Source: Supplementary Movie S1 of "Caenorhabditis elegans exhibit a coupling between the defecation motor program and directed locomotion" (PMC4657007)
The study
The authors film freely behaving C. elegans and use machine vision to measure body length, body posture and direction of locomotion, together with the defecation motor program. That program repeats about every 50-60 s in fed animals and includes a posterior body-wall contraction, an anterior body-wall contraction and expulsion of gut contents.

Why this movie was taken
It is an example of the behaviour of one animal around a defecation event. The file's caption gives no details; from the text it is most likely an unstimulated wild-type (N2) animal, probably an L4 larva. In the assays, animals were sealed singly in 'artificial dirt' chambers filled with concentrated OP50 bacteria in NGM medium and imaged at 10 frames per second, 4.2x magnification. Single grayscale panel, no fluorescent marker, no printed clock or scale bar. The playback rate relative to real time is not stated for this file.

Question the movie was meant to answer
What do the animal's body length, posture and direction of movement do around a defecation event, and when does each change?

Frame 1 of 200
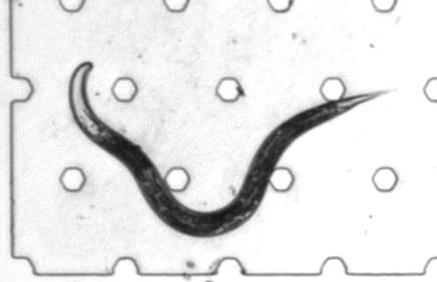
This is one intact *C. elegans*, in which a gut clock and a locomotor circuit share the same body-wall muscles. The blunt, translucent end is the head, where the pharynx pumps in bacteria; the long dark trunk is mostly granule-rich intestine, and the body ends in a fine, clear tail. The pale mid-body patch on the outside of the bend is probably gonad, which lacks the gut's dense granules.

From other work, IP3-receptor-driven calcium oscillations in the intestine set the defecation rhythm. Protons released by the gut trigger the posterior contraction, while the peptide NLP-40 signals to the neurons AVL and DVB, which drive expulsion; AVL also promotes the anterior contraction. For crawling, B-type motor neurons drive forward waves and A-type drive backward ones. The movie asks how body length, posture and travel direction change as the gut program recruits these muscles.

The animal now holds a crawling posture: alternating dorsal and ventral muscle contraction gives a hooked head, a deep mid-body bend and an opposite bend behind it, with the trunk bearing on the chamber posts. The tail is drawn out and no region looks shortened, so no defecation contraction is evident, though one frame cannot establish resting length or direction of travel.

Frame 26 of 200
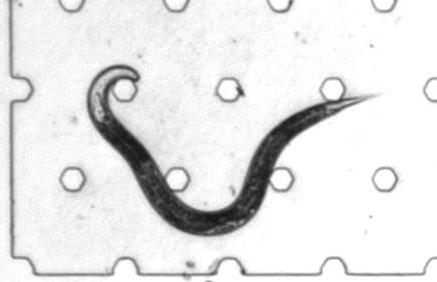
The animal's head is searching while most of its trunk stays almost still. The head muscles relax and re-contract on the same side more than once: the head opens slightly, curls toward the nearest post, almost straightens, then curls tightly around it. Because the deep mid-body bend keeps its place and depth, these bends are not travelling backward as full crawling waves. In other work, head motor neurons such as SMD and RMD drive such casts with some independence from the trunk circuit, and fed worms often dwell this way among bacteria; both probably apply here.

Late in the interval the tail tip draws forward a little along the body's path, and the back of the pharynx has also advanced. This favours a small forward slide, probably a weak trunk drive. The mid-body moves too little to exclude slight posterior shortening, but there is no abrupt tail contraction or visible expulsion, so the defecation program has not clearly begun.

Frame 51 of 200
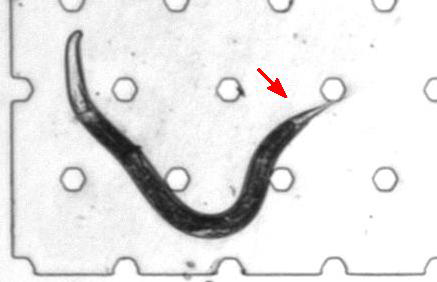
The defecation motor program has now begun with the posterior body-wall contraction. The tail and the rear end of the gut are drawn toward the head over about a dozen frames, from near frame 37, where the authors' arrow appears, to near frame 49, and then hold. The trunk from anterior gut to gut end becomes about 8% shorter and the rear over a tenth thicker, as expected when muscle all round shortens a body of fixed volume. From other work, protons released by the posterior intestine directly excite these muscles (PMC9120479). The slow forward slide of the front fades out by about frame 45.

From about frame 43 a pale zone opens between pharynx and dark gut, and the front ends about 5% longer than when the head was last nearly straight. In other work the posterior contraction drives gut contents forward into the anterior intestine (PMC9492717), which probably explains both. The head, still hooked as the tail starts to contract, uncurls until nearly straight; ordinary search or this internal pressure could contribute. A longer front argues against an anterior contraction yet, and I see no tail relaxation, expulsion or reversal.

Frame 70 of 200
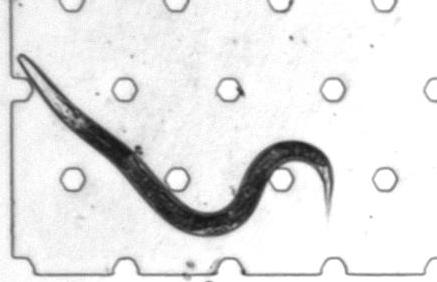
The posterior contraction now starts to release while the tail begins a new bend, a pattern that fits the start of a backward crawling wave. The trunk holds its shortest length until about frame 57. The tail tip then swings toward the opposite side with the gut end still drawn in, and the rear lengthens gradually, regaining a little under half of what it lost by frame 70. The tail curls around the neighbouring post, so muscle on that post's side must now be shortening more than its partner even though the rear as a whole is still short.

The new bend spreads from the tail into the rear gut, and the tail sweeps into new space rather than following the body's old track, as expected if A-type motor neurons are starting a headward wave. The mid-body and front have stopped advancing but have barely moved back, so reversal is probable but not established; a local tail bend or rebound could look similar.

The head finishes straightening and swings outward early, then nearly stops. The pale zone behind the pharynx stays open and the front stays long, so gut contents probably remain displaced forward and no anterior contraction has started. I see no expelled gut contents.

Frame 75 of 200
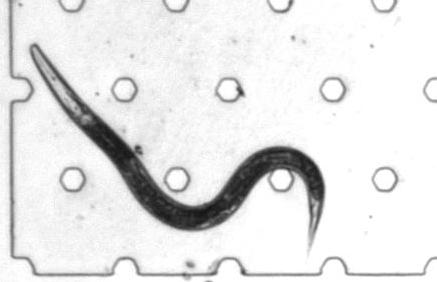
The animal is now reversing, which settles what the previous note left open. The tail leads, pushing backward past its neighbouring post while the head is still held out at full reach. The pharynx and head tip are drawn back only in the second half of the interval, and fastest at the end. Meanwhile the mid-body bend and the opposite bend behind it both shift toward the head as the trunk slides tailward. Bends travelling headward against tailward movement are the mark of a backward crawling wave, and a local tail rebound would not pull the head back.

From other work, command interneurons such as AVA drive the A-type motor neurons in such waves, so they are probably active here. The trunk stays about 4% shorter than before the posterior contraction and scarcely lengthens in this interval. Relaxation therefore does not explain the tail's lead; the wave starting at the tail, and pulling the front back once it reaches the mid-body, fits better.

The head angles slightly sideways as it withdraws but does not shorten, and the pale zone behind the pharynx remains open, so I still see no anterior contraction, nor any expelled gut contents.

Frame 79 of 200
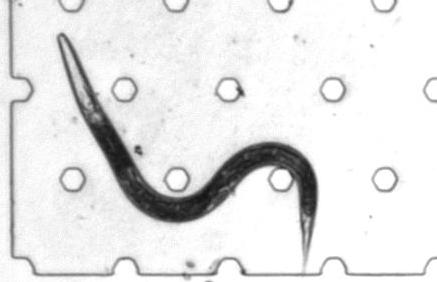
The animal keeps reversing, and its backward wave has moved further up the trunk. The rear gut and tail push past the post while the mid-body and rear bends both shift headward, and the mid-body pale patch slides tailward relative to those bends. The front withdraws little along its own axis: the head and front gut mainly swing toward the inside of the mid-body bend, probably because that bend is advancing into the anterior trunk. The head swing is fastest at first and slows later, as does the tailward push.

Finally the fine tail straightens and its tip turns back outward. Tail muscle is probably relaxing on the inner side of the curl, perhaps beginning the next, opposite half-wave from A-type motor neurons. The rear gut lengthens slightly at the end, so the posterior contraction is still releasing during the reversal.

The head and anterior gut do not measurably shorten, the pale zone behind the pharynx is still open, and no gut contents appear at the tail base, so anterior contraction and expulsion remain unseen.

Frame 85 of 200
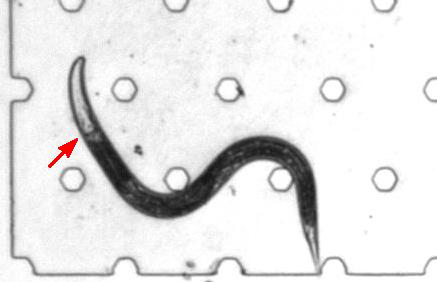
The animal now adds the anterior body-wall contraction to its continuing reversal. The authors' new arrow appears beside the pharynx-gut junction at frame 82, as the head tip starts to draw back faster. Measured along its curve, the stretch from head tip to anterior gut shortens by about 7% within these few frames. The pharynx moves back against the gut and the pale zone between them narrows. Neither bending nor sliding backward would shorten this stretch. In other work AVL promotes this step (PMC9120479), and the contraction sends gut contents back toward the anus (PMC9492717), so the narrowing zone is probably emptying backward.

The rear trunk lengthens over the same frames, nearly back to its earlier length, so the posterior contraction finishes releasing as the anterior one begins.

The head also curls toward the inside of the mid-body bend. The bends keep shifting headward and the mid-body now bears on its post, so the backward wave continues. The rear gut still advances, but the tail tip has met the chamber wall and slides outward along it; wall deflection therefore explains its turn at least as well as my proposed half-wave.

No expelled contents are visible.

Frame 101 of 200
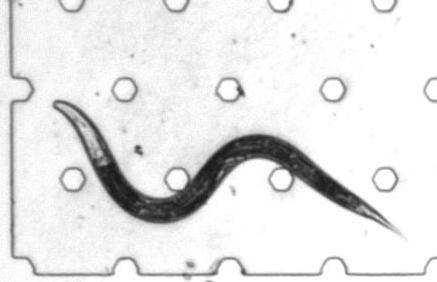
The animal completes its anterior contraction while its reversal runs down. The stretch from head tip to anterior gut keeps shortening until about frame 93, ending about 12% shorter than before this contraction began, and stays short even when the head is nearly straight. The pale zone closes as the pharynx comes up against the dark gut by about frame 90, so contents stored in the anterior gut have probably been driven back.

The pharynx-gut junction slides tailward through most of the interval and then stalls, while the mid-body bend scarcely moves, so backward drive from A-type motor neurons is probably fading.

The tail meanwhile reverses its curl. The rear trunk leans outward first, with the tail tip caught and hooked against the chamber wall; the tail then snaps free and swings wide, opening the rear bend before settling. The early lean suggests a shift in muscle balance toward the outer side, but the fast swing probably includes elastic release from the wall.

The head swings outward, partly back, then outward again, so search continues. A small pale patch in the rear gut could be an opening lumen. In other work expulsion starts at about the same time as the anterior contraction (PMC9120479), but no expelled contents are visible here.

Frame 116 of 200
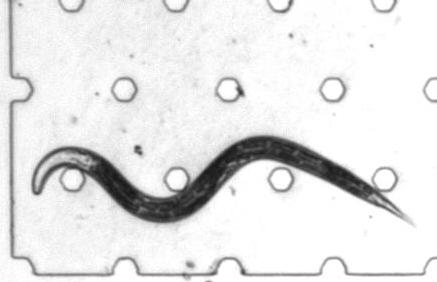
The animal has stopped reversing and pauses, with its mid-body bend fixed, while its head and tail change posture. The trunk behind the anterior gut regains its last few percent of length, so nothing of the posterior contraction remains. The stretch from head to anterior gut stays short, and no pale zone reopens behind the pharynx.

No expulsion is visible. A dark speck emerges at the ventral edge of the tail base, near the anus, but it lay in that spot before the tail swept over it near frame 97, so the tail only uncovers debris. A fainter fleck drifts beside the rear gut for about five frames, well forward of the anus, and is probably suspended debris. The pale rear-gut patch looks much the same before and after, so it is probably ordinary anatomy rather than an opening lumen.

The tail sweeps outward mainly late in the interval, straightening the rear. Meanwhile the head swings toward the ventral side: its tip turns first, then the bend spreads over the pharynx and tightens around the post. In the last few frames the anterior gut creeps slightly headward. This could start a forward wave, but with so little progress it may be only head search.

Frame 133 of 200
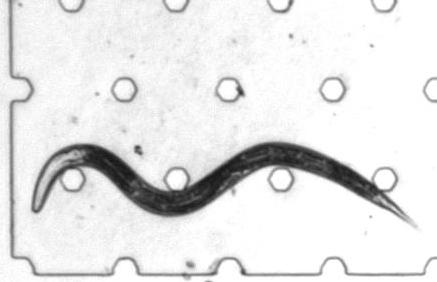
The animal's front half now moves forward while its tail stays anchored, so it is probably making the transition from reversal to forward crawling. The pharynx-gut junction and anterior gut slide headward, mostly in the first half of the interval. Meanwhile the mid-body and rear bends flatten and drift tailward relative to the chamber, with the mid-body pressed up against its post.

Tailward drift of the bends as the front advances fits an early forward wave, probably driven by B-type motor neurons as A-type drive fades. But the tail tip does not follow: it creeps slightly outward. The length of the trunk along its curve scarcely changes, so recovery from shortening adds little. Relaxing bends, which lengthen the straight span from head to tail, could still explain much of this.

The head reaches out, curls ventrally, opens outward and curls back again, so searching continues on top of the advance. I see no expelled contents near the anus.

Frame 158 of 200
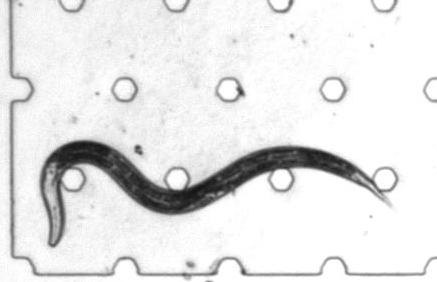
The animal is now crawling forward with its whole body, which settles the transition left open in the last note. The front stalls at first while the head curls ventrally. The pharynx-gut junction then slides around the anterior post, and the tail tip slides headward, fastest in mid-interval and then more slowly. With both ends advancing, bend relaxation or recovery from shortening can no longer account for the movement.

The rear bend shifts tailward relative to the chamber while the anterior and mid-body bends nearly hold their places, so the trunk feeds through them and bears on the posts. Bends moving back along an advancing body mark a forward wave, so B-type motor neurons probably dominate now, with command neurons such as AVB driving them.

The head hooks most tightly, then extends and swings dorsally, leaving a shallow S-curve. This could seed the next half-wave, though head search remains possible. I see no renewed defecation contraction and no expulsion.

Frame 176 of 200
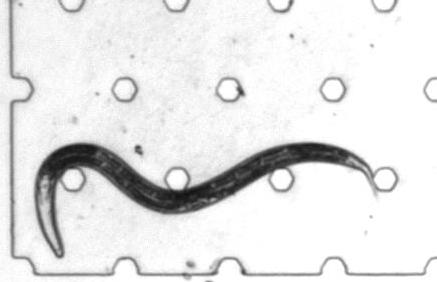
The animal continues its forward crawl, now more slowly, and the forward wave has reached the rear trunk and tail. The pharynx-gut junction slides further past the anterior post, and the tail tip draws headward by a similar amount, gradually at first and fastest at the end. The mid-body bend barely shifts, whereas the rear bend moves clearly tailward and the tail base curves more sharply ventrally. This fits posterior B-type motor neurons passing the ventral bend into the tail, although the tail is pressed against its post, which probably adds some of the hook.

The head casts dorsally, straightens, curls ventrally and then reaches forward. The dorsal bend is replaced without spreading into the trunk, so last note's dorsal swing looks more like head search than the seed of a half-wave.

Head length is little changed and both ends advance together, so I see no new posterior or anterior contraction. No expulsion is visible.

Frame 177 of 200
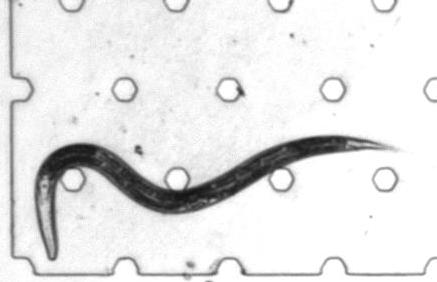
The animal's tail flicks dorsally off its post, most likely because bent tissue held against the post has been released. Within a single frame step the hooked tail becomes nearly straight, its tip passes to the other side of the post's near face, and the rear trunk lifts dorsally and flattens its bend. The post had stood in the way of this straightening, so the body wall and pressurised cuticle probably sprang back once the tail slipped clear. Dorsal muscle contraction could have helped start it, but no dorsal bend forms beyond straight.

This weakens the last note: the post probably made more of the ventral tail hook than posterior B-type motor neurons did.

The mid-body bend and pharynx-gut junction hardly move, so this is neither a crawling step nor a reversal. The gut end-to-tip distance is about unchanged, which argues against a posterior contraction. The head straightens slightly, probably continuing its search.

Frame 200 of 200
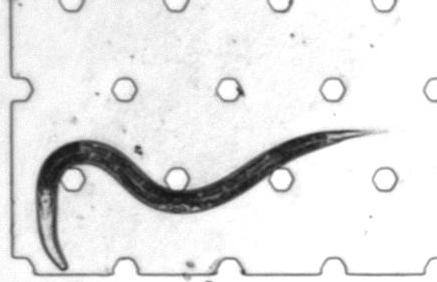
The animal pauses, then resumes forward crawling as its rear bend passes off the tail. The freed tail falls partly back ventrally by the next frame and holds that bend for several frames, while the head casts dorsally and the trunk hardly moves. The post cannot hold this ventral bend, so ventral tail muscle probably contributed more to the earlier hook than my last note allowed. The anterior gut, mid-body patch and gut end then slide headward by similar amounts, and the rear bend flattens until the tail is nearly straight. This fits renewed drive from B-type motor neurons.

The head swings back through straight and ends curling ventrally, so searching continues alongside the crawl. The gut end's gradual advance, matched further forward, argues against another posterior contraction, and I see no expulsion.

Overall, this animal shows a posterior contraction, a reversal that starts while the contraction is still releasing, an anterior contraction during that reversal, a stall, then forward crawling. Expulsion is never visible. One event cannot show how tightly these steps are coupled.

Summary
In other work, calcium oscillations in the intestine time defecation. Protons from the gut contract posterior muscle, AVL and DVB drive the anterior contraction and expulsion, and A- and B-type motor neurons drive backward and forward waves through the same body-wall muscles.

Here the animal first dwells, searching with its head and sliding slightly forward. The posterior contraction builds over frames 37-49, shortening and thickening the rear while a pale zone opens behind the pharynx, probably because gut contents are driven forward. Release begins near frame 57 as the tail starts a headward bend, and the front begins to reverse at frames 72-73. The anterior contraction follows from about frame 81 to 93: the front shortens, the pharynx moves back and the pale zone closes. The reversal stalls by about frame 99. The front advances by frame 133, and the whole body crawls forward by frame 158, then intermittently to frame 200.

No expulsion is visible. The speck near the anus at frame 116 already lay there in frame 1, and a faint fleck that drifts past in frames 112-117 is well forward of the anus. Playback rate is unknown. At 10 frames per second the movie would last 20 s.

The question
The movie answers this for one event. Body length dips twice. The trunk behind the anterior gut shortens by about 8% (frames 37-49), then recovers gradually, mostly by frame 83 and fully by about frame 103. The front lengthens during the posterior contraction, by about 7% at most, then shortens by about 12% (frames 81-93). Measured along the curve from head tip to gut end, the animal is about 4% shorter at the first dip, back near its starting length at frames 79-82, and about 3% shorter at the second. A tightly hooked head makes single values uncertain by a few percent.

Direction runs from slow forward slide, fading by about frame 45, to pause, to reversal (72-99), to pause, to forward crawling. The reversal therefore starts after the posterior contraction peaks and before the anterior one.

Posture changes from a nearly fixed trunk to headward-moving bends, then to bends that move tailward. Expulsion is not shown, and one event cannot show how regularly these steps are coupled.

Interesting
1. The reversal begins while the rear is still about 4% short and before the anterior contraction. Something linked to the posterior contraction or its partial release might help start the backward wave. In other work about 20% of untreated cycles were followed by a short reversal; touch receptor neurons were needed for the nicotine-enhanced coupling but not the spontaneous one (PMC12507281). The order here is clear but the cause is a guess. Imaging AVA and A-type motor neuron calcium in animals lacking the posterior contraction (*pbo-4*) would test it.

2. The front lengthens and a pale zone opens as the rear contracts, then both reverse with the anterior contraction. This fits gut contents moving forward and back (PMC9492717). The head also uncurls as the zone opens, so internal pressure might help straighten it, although it casts at other times too. I am confident of the zone, unsure of the link. Fluorescent particles in the gut, imaged with head curvature over many cycles, would test it.

3. The tail springs off its post at frame 177 within one frame step and falls partly back by the next, suggesting that the cuticle and bent body store elastic energy against obstacles. I am moderately sure, because muscle could contribute. Comparing recoil in paralysed animals, cuticle mutants and post-free chambers would separate the two.

